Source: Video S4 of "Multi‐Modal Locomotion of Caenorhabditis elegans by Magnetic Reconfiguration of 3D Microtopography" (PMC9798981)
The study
The authors place living worms in buffer on arrays of soft PDMS pillars loaded with iron particles. A linear magnetic field changes the pillars' shape and spacing without contact, and the authors film how the worms move.

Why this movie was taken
It uses the array whose iron particles are aligned diagonally, so that pillars twist, bend and can touch neighbours as the field rises. The title card gives 0.05 to 0.6 T and says real-time video. The worms are probably adult wild type (not stated for this file). The last frame has three panels, left to right 0.2, 0.4 and 0.6 T; an arrow marks field direction (left to right). Dark blocks are pillar tops seen from above. The worm is transparent, so its body is drawn as a white curve with a blue arrowhead at the head; dotted lines trace its path and 'Goal' is an added label. Each panel has its own clock, apparently seconds:milliseconds. Scale bars 200 µm. Printed movement names and speeds are the authors' interpretation.

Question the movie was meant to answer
How does a worm move through this array at different field strengths, and does its path or speed differ between them?

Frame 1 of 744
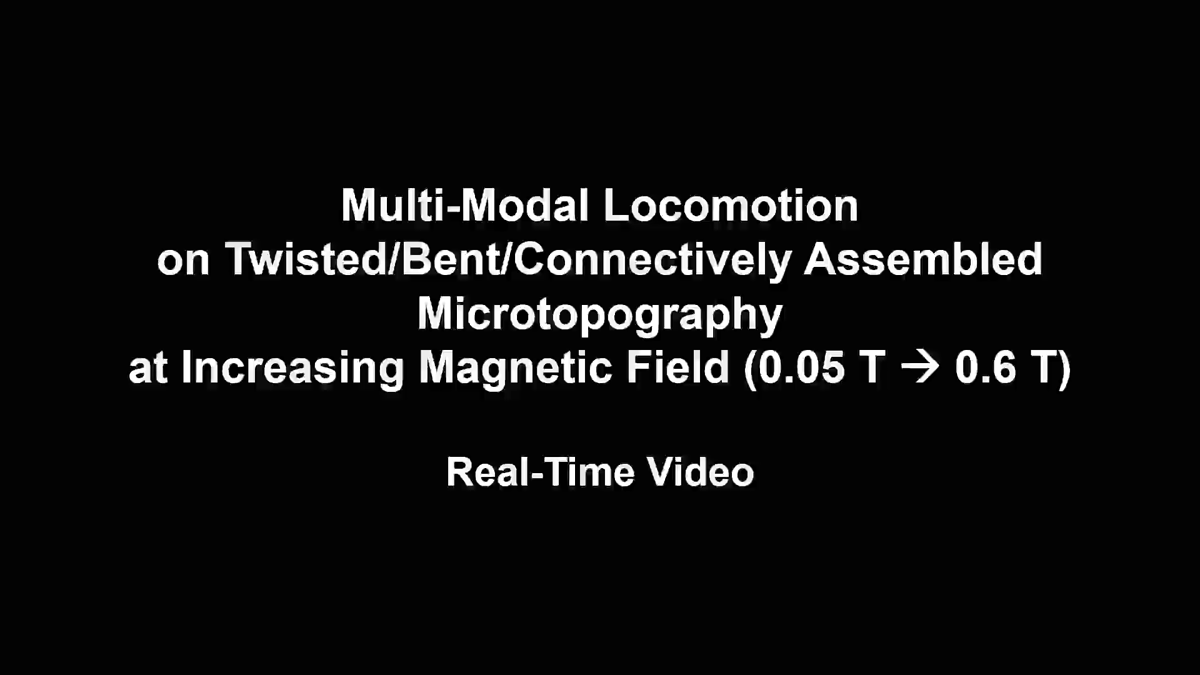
The system is a nematode pushing through a field of obstacles. From other work, *C. elegans* moves by passing bends along its body: cholinergic motor neurons contract body-wall muscle on one side while GABAergic neurons relax the opposite side, and the pressurised body and elastic cuticle turn this into undulation. B-type motor neurons sense bending and help carry the wave from head to tail during forward movement; A-type neurons drive reversals. The gait also adapts to load, from fast, long-wavelength swimming in fluid to slower, tighter bends when crawling. Pillars in buffer add solid points to push against, and in other pillar arrays suitable spacing can make worms faster than free swimming. Contact also excites touch neurons, which can trigger reversals or turns.

Here the field changes those contacts by twisting, bending and joining soft pillars, so the experiment asks whether the worm's path and speed follow the gaps it is given. A direct response to the field is harder to exclude, since magnetic sensing in worms is disputed.

No worm or pillar is visible yet: the title card only announces a rise from 0.05 to 0.6 T in real time. Its "multi-modal locomotion" is the authors' interpretation, still to be tested against the movement itself.

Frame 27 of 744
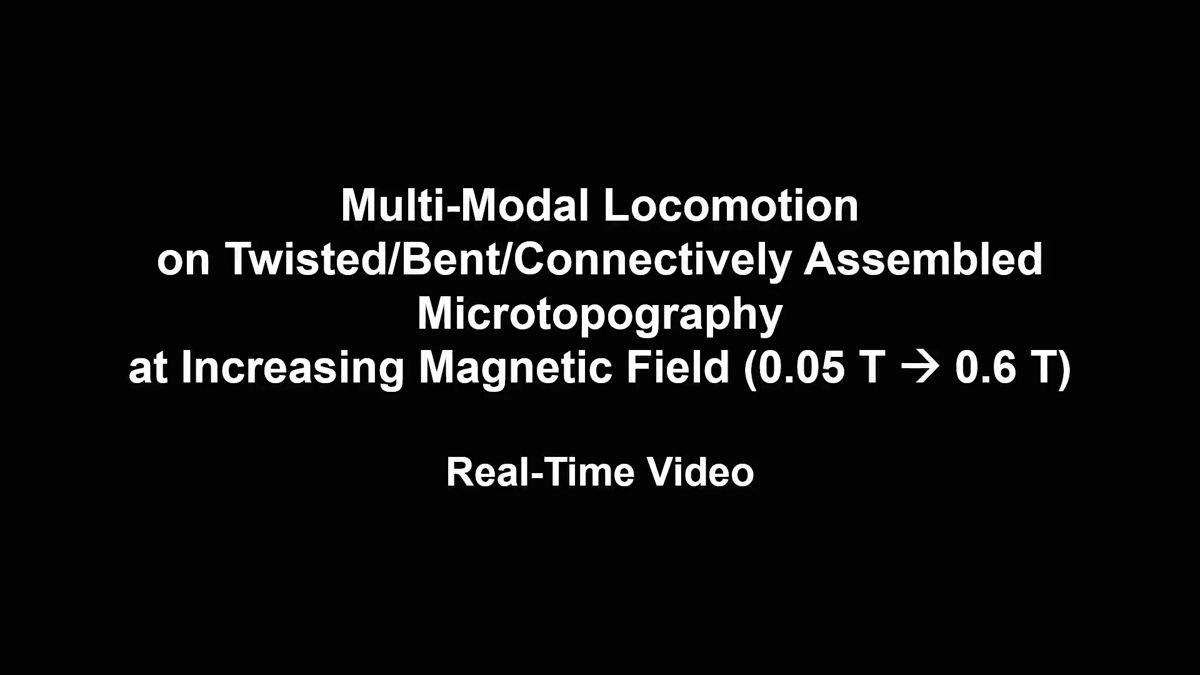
Neither the worm nor the pillars have appeared yet: the title card is unchanged throughout this interval, so nothing here bears on the animal's gait, path or speed, and no time has passed for the worm that we can measure.

The card's "real-time" claim does matter for what follows. If it holds, body bends can be judged against known rates from other work, roughly two per second when *C. elegans* swims in thin fluid and about one every two seconds when it crawls on agar. A worm among pillars in buffer might fall anywhere in that range, depending on how firmly its flanks press on the posts. The panel clocks, once they show, will be the better timebase for testing this.

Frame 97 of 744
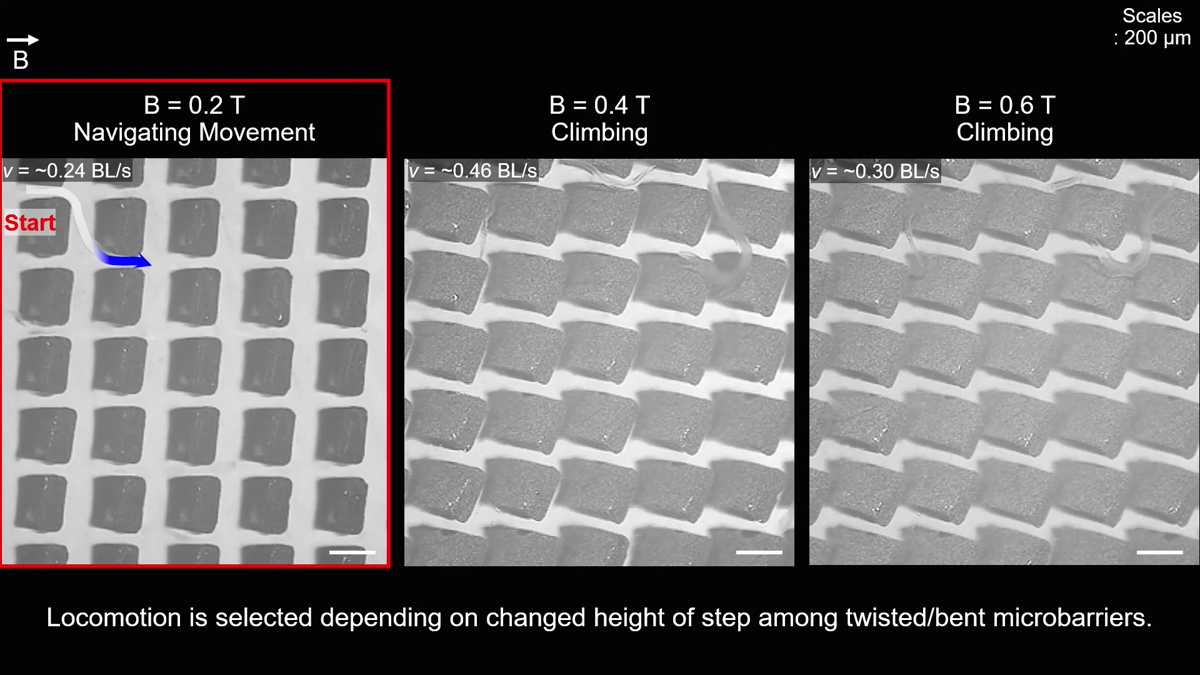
At 0.2 T the worm fits its body to the gaps. Its traced S-curve runs along one lane, down between two pillars and into the next, so head and trunk bends match pillar corners. The lanes look only slightly wider than an adult, so each bend could push against a wall and strengthen the proprioceptive feedback that carries the wave backward.

At 0.4 and 0.6 T the twisted pillars meet their neighbours along the field, closing most cross-lanes. Faint, strongly curved bodies, apparently more than one worm per panel, lie across the pillar tops, which fits climbing: a head blocked sideways may lift over the low step. With the view from above, height is inferred, and drifting over the tops remains possible.

The authors' speeds (0.24, 0.46, 0.30 BL/s) do not rise steadily with field, hinting that contact geometry matters more than field strength. No displacement has been seen yet, so gait and speed remain untested.

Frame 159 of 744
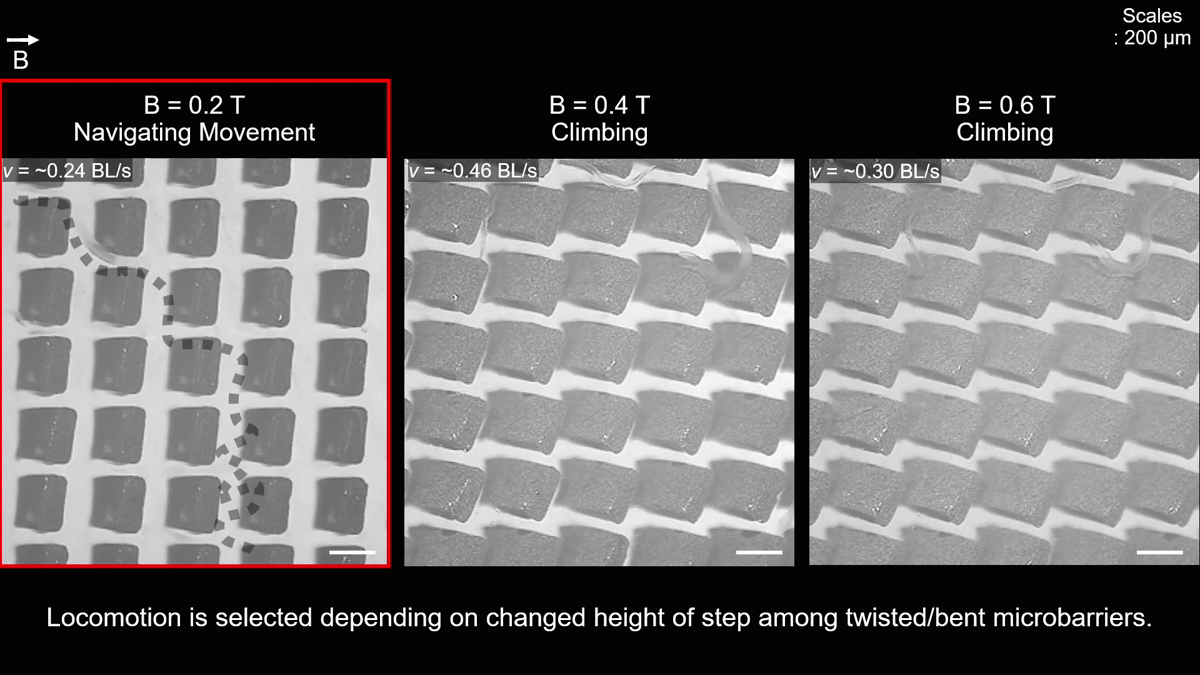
The worm at 0.2 T has not moved yet. Its faint body still hugs the corner of the same pillar, and the animals at 0.4 and 0.6 T hold their poses, so the footage is paused and this says nothing about muscle activity. The new evidence is the authors' dotted path, which previews a route still to be seen.

If accurate, the worm first descends like a staircase, alternating lanes along and across the field about one pillar pitch at a time. Its body spans two to three pitches, so the trunk could lever on several posts while the head searches for the next opening. Repeated sideways turns also argue against simple guidance along the field axis.

Lower down, the path stays in one cross-lane and zigzags tightly. That may be head swings or undulation between facing walls, or brief touch-evoked reversals; a drawn line cannot separate them. Where it overlaps pillar edges, the worm could pass beneath a leaning top, or the tracing is simply coarse.

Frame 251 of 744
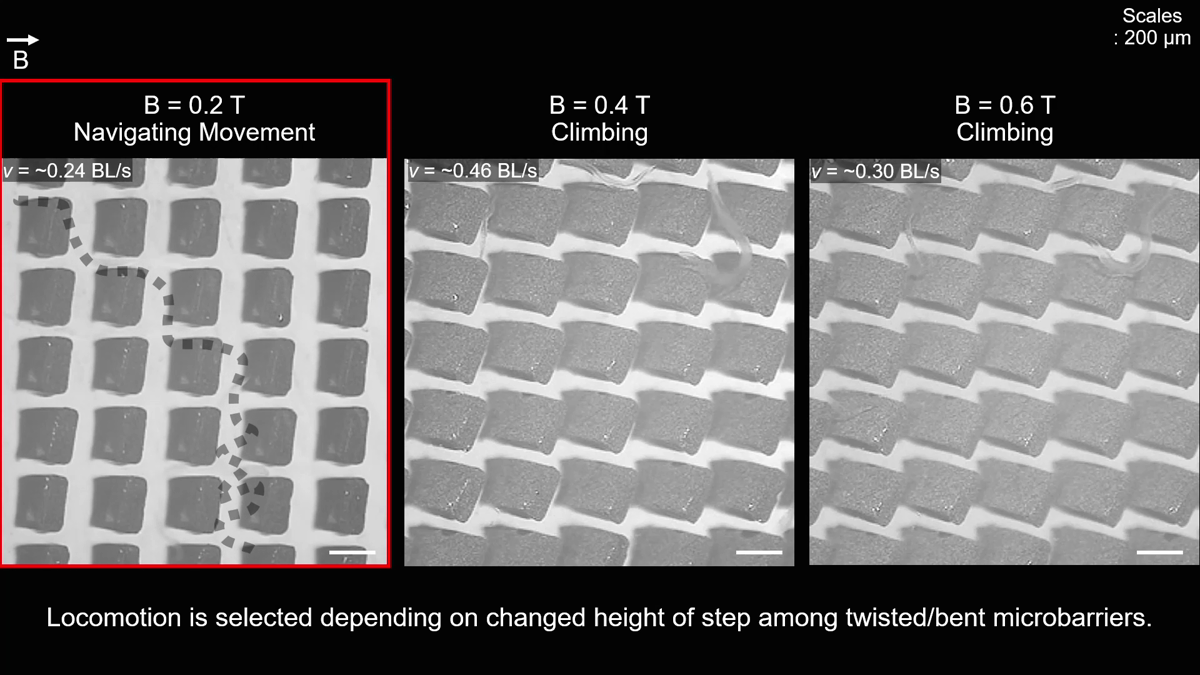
The worm at 0.2 T is now travelling, and it threads between the pillars. Its front runs along one lane, rounds a corner, descends a cross-lane, repeats this one column and row on, then enters the cross-lane of the zigzag. Over about 3 s it gains nearly two columns and three rows, about 1.1 mm. The body lies along pillar flanks and holds each corner as it slides past, so muscle probably presses the curved trunk against successive posts while B-type neurons sustain a forward wave.

It then slows. The front covers roughly 0.4 mm/s over the staircase but only about half that once in the last cross-lane, where the contact between trunk and pillar edge shifts tailward as the body keeps bending. Slipping undulation or a brief back-up would both fit.

A second animal crosses the same panel. It follows a lane with the field, turns into a cross-lane, takes the next lane and leaves in the opposite cross-lane direction, at roughly 0.7 mm/s while moving. Two worms taking lanes in opposite directions support guidance by the gaps, and their different speeds warn that individuals vary within one field. Worms at 0.4 and 0.6 T are still held.

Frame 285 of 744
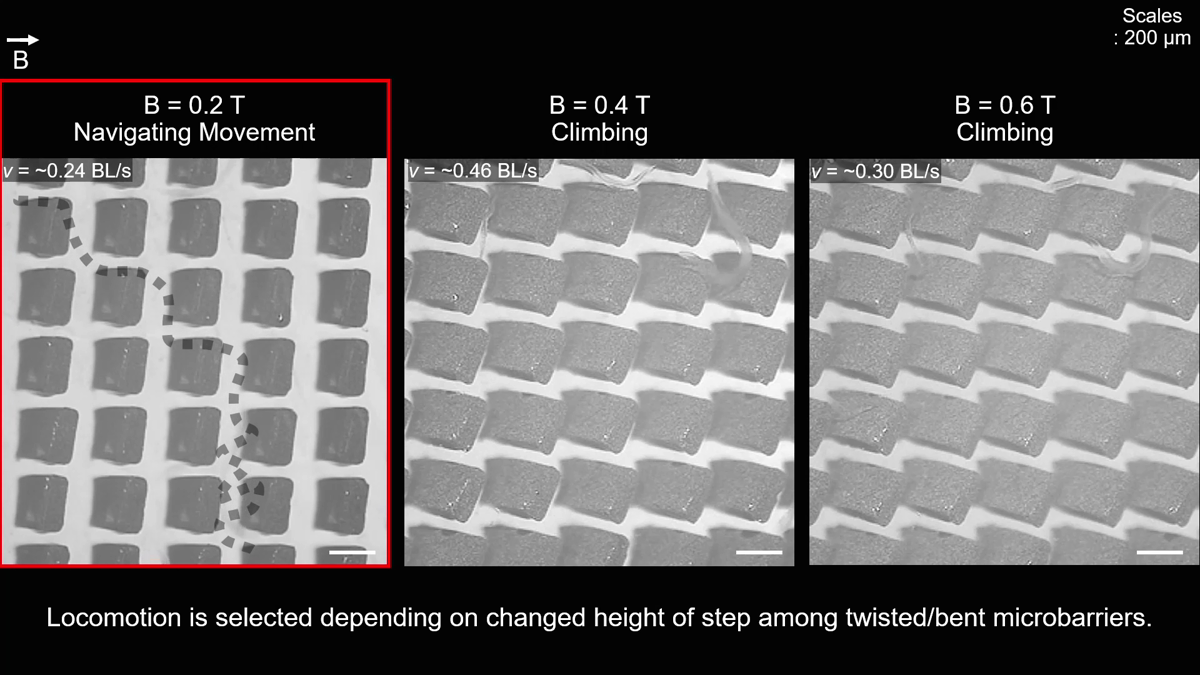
The worm at 0.2 T undulates rapidly but slips, working within the single cross-lane where its path zigzags. The same arched pose returns after about 20 frames, 0.67 s if playback is 30 frames per second, so it bends at about 1.5 Hz. Each bend starts near the head, touches the edge of one pillar, then passes tailward to the pillar above, while the body gains less than 0.1 mm per cycle.

That rhythm equals the 1.5 Hz reported for worms swimming freely in buffer, which advanced only about 0.12 mm/s (PMC2430527). The worm has therefore probably gone from levering on corners to something close to swimming between facing walls, where a straight lane offers little to push against. The tailward order of bends favours forward drive from B-type neurons over a switch to A-type reversal, although the rear end is too faint to exclude a brief back-up.

The pale trunk overlaps the dark pillar margin by about a body width. It may ride over the rim or lie against a flank exposed by the post's lean, so pale body over dark material is not by itself proof of climbing. The other two worms remain held.

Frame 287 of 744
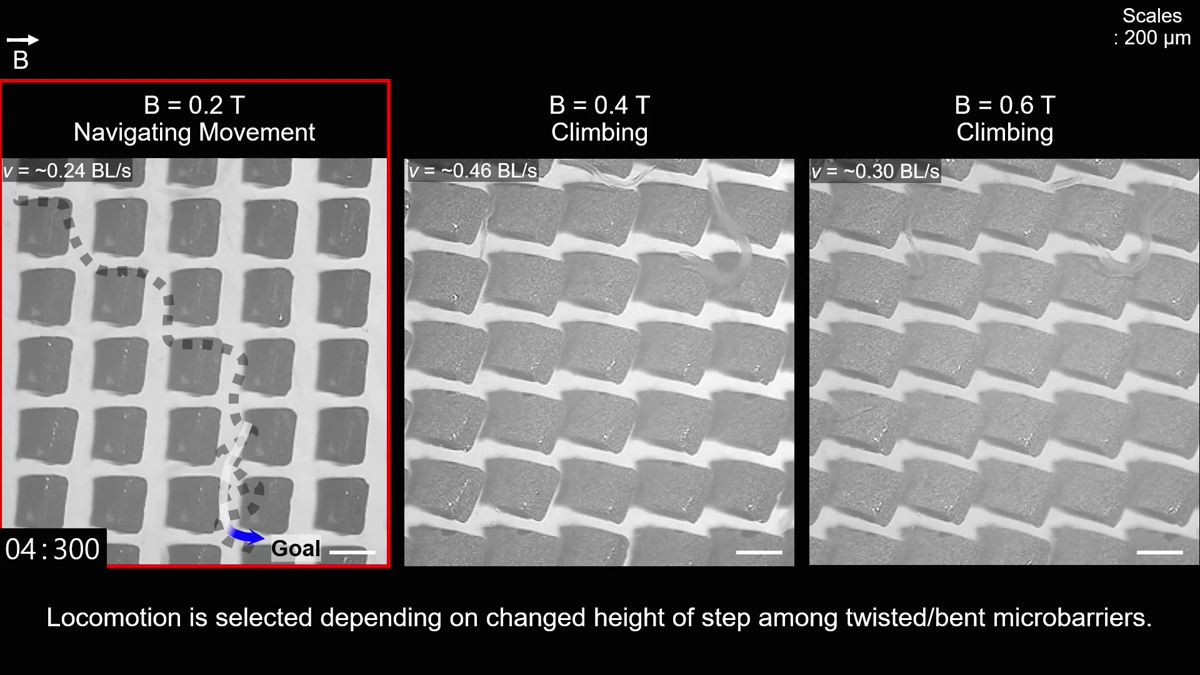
The worm at 0.2 T has reached the end of its run, and the newly drawn outline places its head leading, turning from the cross-lane into a gap along the field. That is the authors' tracing rather than fresh movement, but a head-first finish fits net forward drive from B-type motor neurons. The trunk is drawn as a shallow curve over nearly two rows, overlapping pillar edges, so probably flank contact steers the bend, though the outline cannot prove it.

The clock reads about 4.3 s, and the run took about 128 frames, so playback is close to 30 frames per second and the real-time claim holds here. From its starting to its final head position the worm moved about 1.3 mm, or 0.31 mm/s. The printed 0.24 BL/s would then mean a body of about 1.3 mm, plausible for a large adult, although the drawn body is only about 0.6 mm, perhaps because the faint tail is untraced. The average hides two phases, a faster staircase and a slower, slipping stretch. The other worms remain held.

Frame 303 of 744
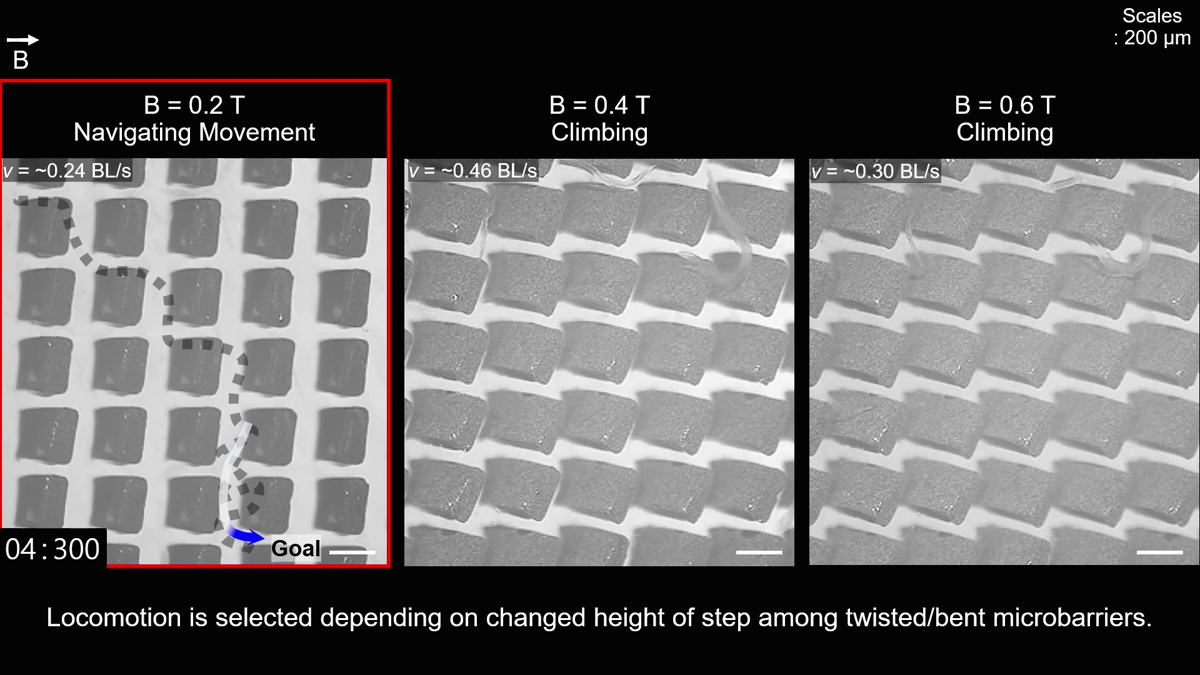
The worm at 0.2 T does not move over this interval. Its traced body and head stay in the same cross-lane and its clock remains at 4.3 s, so this is a held end frame and not a behavioural pause. It therefore says nothing about whether the motor circuit stopped, reversed or would have carried the head on into the next gap. The animals at 0.4 and 0.6 T are held as well.

The caption attributes the choice of gait to step height between twisted or bent pillars. That is plausible mechanically: a low step might let a worm's head lift over, while open lanes let its flanks push sideways. However, the view from above does not measure height, and lane closure changes along with the field, so the coming 0.4 T run must show whether the body really crosses pillar tops.

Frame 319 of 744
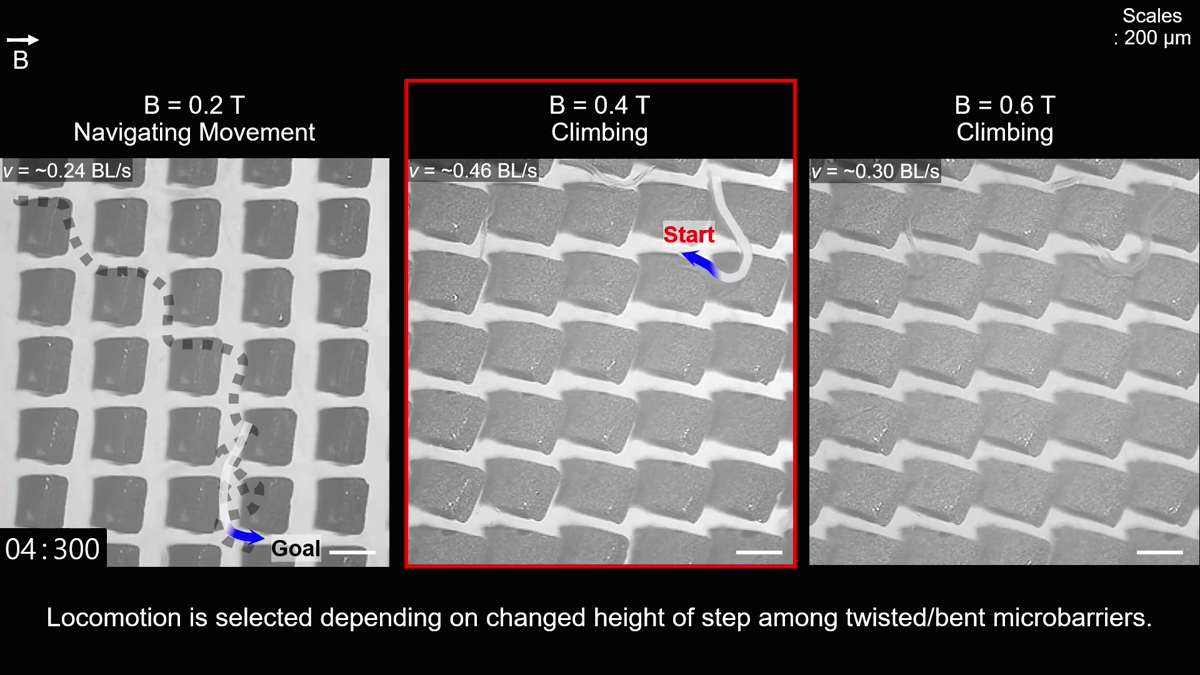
The worm at 0.4 T has not moved; the authors have only traced its starting pose, yet that pose already differs from the 0.2 T worm. Its trunk runs from the upper lane across the first row, over the next lane and onto a second-row pillar, where the front hooks back roughly against the field. The pale body shows against the dark, iron-loaded tops, so it probably lies above them, although how it got there is unseen.

The hook follows no pillar edge. Its curvature therefore probably comes from strong one-sided muscle contraction, as in a deep head swing or the start of an omega turn, more than from flank contact. A single pose cannot separate these.

The traced body is about 0.75 mm, so the printed 0.46 BL/s would mean about 0.35 mm/s, but about 0.6 mm/s if the authors used the longer body implied at 0.2 T. Rhythmic bends travelling tailward would support active crawling; movement without them would suggest drift.

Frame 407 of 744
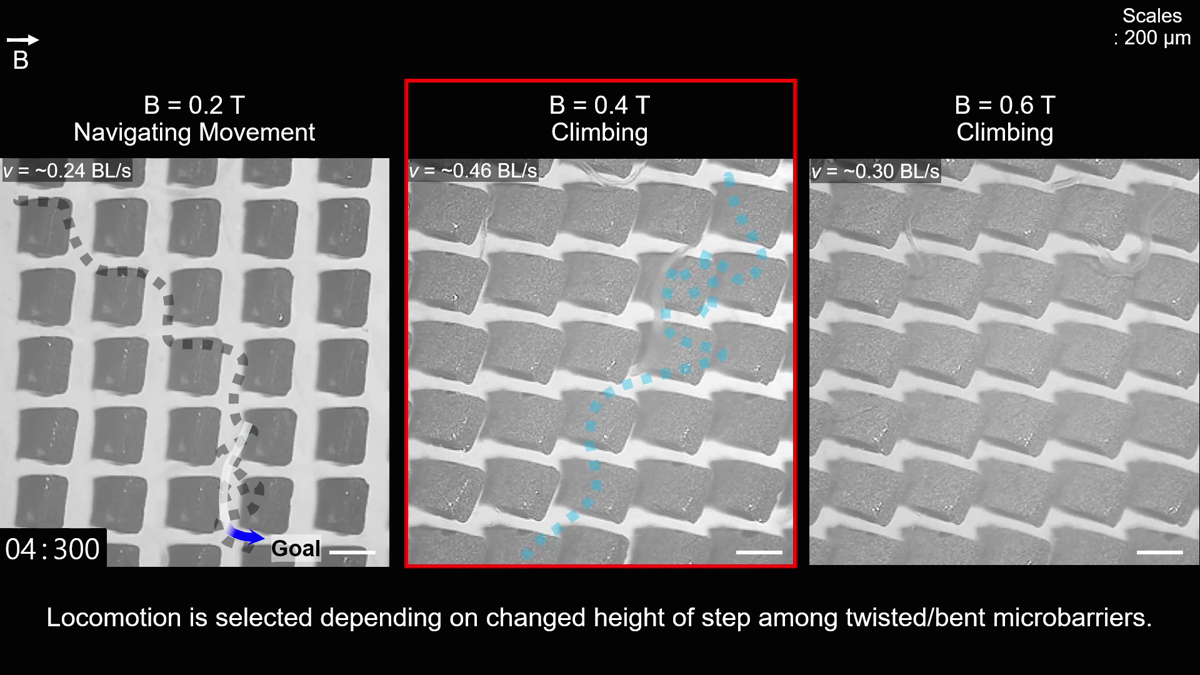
The worm at 0.4 T is now moving, and it crosses rows of joined pillars instead of following only the lanes between them. Its front sweeps out of the starting hook, reaches over the second row into the next lane, bends there with the field, then swings back against it over the third row. The trunk ends as a shallow arc spanning both rows and the lane. Pale body over closed rows supports passage over them, although height is still inferred.

These alternating bends are made while the rear keeps advancing, so body-wall muscle is driving a forward wave and drift alone is unlikely. The starting hook was a deep head swing, not an omega turn, because the rear follows the new bends without the body folding back on itself.

The loops in the newly drawn path fit these wide swings of the head, and no back-up of the trunk is visible, so they need not mean reversal. Later the trunk crosses each row within about a third of a pillar from the seam, where a step or notch between neighbours probably gives it a foothold.

